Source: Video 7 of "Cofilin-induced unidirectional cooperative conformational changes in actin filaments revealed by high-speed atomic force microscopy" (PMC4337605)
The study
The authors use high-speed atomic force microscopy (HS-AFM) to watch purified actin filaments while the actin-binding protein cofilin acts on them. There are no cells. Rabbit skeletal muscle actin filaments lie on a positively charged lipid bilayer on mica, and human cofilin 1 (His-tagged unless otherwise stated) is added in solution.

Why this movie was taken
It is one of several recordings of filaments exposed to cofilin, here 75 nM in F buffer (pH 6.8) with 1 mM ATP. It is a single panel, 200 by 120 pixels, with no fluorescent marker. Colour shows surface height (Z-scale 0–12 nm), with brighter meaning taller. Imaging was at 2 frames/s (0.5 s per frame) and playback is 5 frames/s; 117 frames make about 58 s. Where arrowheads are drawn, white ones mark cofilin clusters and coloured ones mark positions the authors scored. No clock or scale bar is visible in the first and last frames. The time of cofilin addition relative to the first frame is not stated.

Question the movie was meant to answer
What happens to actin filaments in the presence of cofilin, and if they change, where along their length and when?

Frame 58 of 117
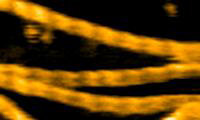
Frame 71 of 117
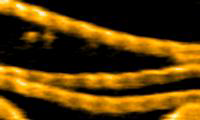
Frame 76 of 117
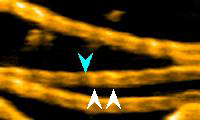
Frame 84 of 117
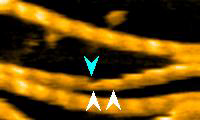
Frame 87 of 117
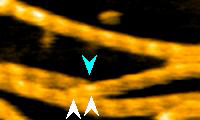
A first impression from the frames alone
The break is also close to the fork where the middle filament peels away from its neighbour, so cofilin and mechanics are confounded. Seen: on one side of the break the middle filament lies against or very near the lower filament. On the other it spans an open gap to the bridge with the upper filament. The scored site is near the start of that gap in frames 73-83. Inference: the fork and the bridge could act as two anchors, so bending or torque would concentrate where the held part meets the free span. The weak site may have needed both a cluster boundary and this clamp. That would explain why the upper filament's tall pair, with no such fork beside it, did not break. The notes mention bending but not this coincidence.

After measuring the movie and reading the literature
Filament break near a fork: coincidence not excluded
An actin filament that cofilin cut beside a cofilin-coated patch also lay close to where it separates from a neighbour, but 21 of 30 other recorded breaks had no such fork or contact nearby, so the fork is not needed for cutting, although the movies cannot say whether it helps.

The deciding tests could not be run. Torque leaves no trace in these images, and break rates of intact cluster edges near and far from forks were not counted. What follows limits the idea; it does not refute it.

In this recording a filament carrying a two-crossover cofilin cluster breaks in the bare half helix just left of the cluster. The first reader noticed that the break also lies near a fork where the filament leaves its lower neighbour, and proposed a mechanical clamp.

The nearness is real. The dark gap closes at x of 72-75 pixels at low thresholds and the break is scored at 85, some 15-20 nm away. The fork is only apparent: it slides to x=54 at a higher threshold, and the filament centres are about 28 nm apart there, so contact is not resolved.

The bend across the site is 3-5 degrees. It is largest, 5.3 degrees, in the last five frames, which favours the reader. Yet a similar curvature peak beyond the cluster did not break, and cluster and fork had lain together for about 40 s.

In five other movies I examined 30 scored breaks. Twenty-one had no fork or contact within 25 pixels, and 16 of those were beside or inside a cofilin cluster. A fork is therefore not required. Does it help? On the same filaments, uniformly placed breaks would fall near a fork 7.1 times in 30; the automatic rule counted 10 (P=0.10), or 11 of 31 with this event (P=0.07). That is a weak excess against my reading, and too small a sample to settle. A random point on this particular filament would be as near a fork 42% of the time. Curvature at breaks averaged the 39th percentile of the filament concerned; this event ranked at the 64th, and a visibly kinked site at the 93rd.

The source paper shows the event as Figure 6B and scores it as a boundary break. None of the severing figures or text read relates breaks to neighbours. The general idea is known: PMC10949937 states that twist-constrained filaments are severed much faster, while boundary severing is unaffected by fascin bundling. Only the setting, an uncrosslinked fork on lipid, would be new. The primary torque paper could not be opened.

I put an ordinary boundary break with a fork nearby by chance at about 70%, and a clamp at about 15%. Counting cluster edges near and far from forks, with their break times, would decide.

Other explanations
(1) Clamp: fork and bridge limit twist or bending so that the cluster edge beside the fork breaks (about 15%). For: 10-13 px away; non-significant excess of breaks near forks (10 against 7.1 of 30, P=0.10); bend largest in the last 5 frames; twist-constrained filaments are severed faster by cofilin. Against: no resolved contact; 21 of 30 breaks without a fork; equal curvature at x~130-135 unbroken; the combination stood ~40 s. Torque not measurable. (2) Other cause, mainly AFM tip force on a loosely held span (about 5%), or an intrinsically fast-severing cluster edge set by polarity (about 10%; PMC7961102 describes fast pointed-end and slow barbed-end boundaries). Tip force, for: the fragment moves sideways in frames 84-85; against: no severing without cofilin or at 10 nM in the Video 11 legend. Polarity, for: only one of two edges broke; against: bare half-pitches 25 px left and 23 px right do not resolve polarity and, if taken at face value, would put the broken edge on the barbed side. (3) Separate question, the nature of the fork: tip-broadened profiles overlapping rather than a physical junction (about 60%). For: it moves ~20 px with threshold and separation there is ~28 nm. Against: the filaments do converge to ~17 nm at the left.

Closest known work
Nearest opened: PMC10949937 (passages), cofilin on fascin bundles. Same: cofilin severing on filaments held beside neighbours; it states that twist-constrained filaments sever up to two orders of magnitude faster and that boundary severing is unaffected by fascin bundling when twist is free. Differs: crosslinker, deliberate anchors, fluorescence, no fork geometry. Left as new: only whether an uncrosslinked fork on a lipid surface can act as such a constraint, which is untested. PMC6377502 (Wioland 2019, not openable; known only through its title and citations in PMC10949937 and PMC10111394): torsional stress on cross-linked filaments boosts severing, the same idea. PMC10111394 (passages): review citing that work for more efficient severing of bent regions. PMC7961102 (passages; abstract): fast and slow boundaries, an alternative reason for one edge to break. PMC4337605: source, opened.

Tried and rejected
First fork trace was captured by the cyan arrowhead in frames 73-83 (values near 94) and ran to its limit after the break (100); replaced by gap-row tracing. Short-window curvature (12 px) follows the helix undulation and was not used. Lower-filament bottom edge was too noisy. Automatic gap values of 1-2 px in a check are often edge noise, so merged columns plus visual check were used; Video 9 frame 165 (7 merged columns) is a crop edge and was recounted as isolated by eye, but it still counts in the automatic 10 of 30. In the 21 'no fork' events a few have close but unmerged parallel neighbours (Video 9 f236, 2 px; Video 6 f95, 3 px; Video 10 f209, 4 px). The base-rate test treats length as uniform, not cluster edges, and several breaks share sequences. Polarity not resolved. The upper filament's unbroken pair is n=1 and given no weight; the middle filament also has an unbroken tall spot near x~18-21 in the closely apposed stretch.

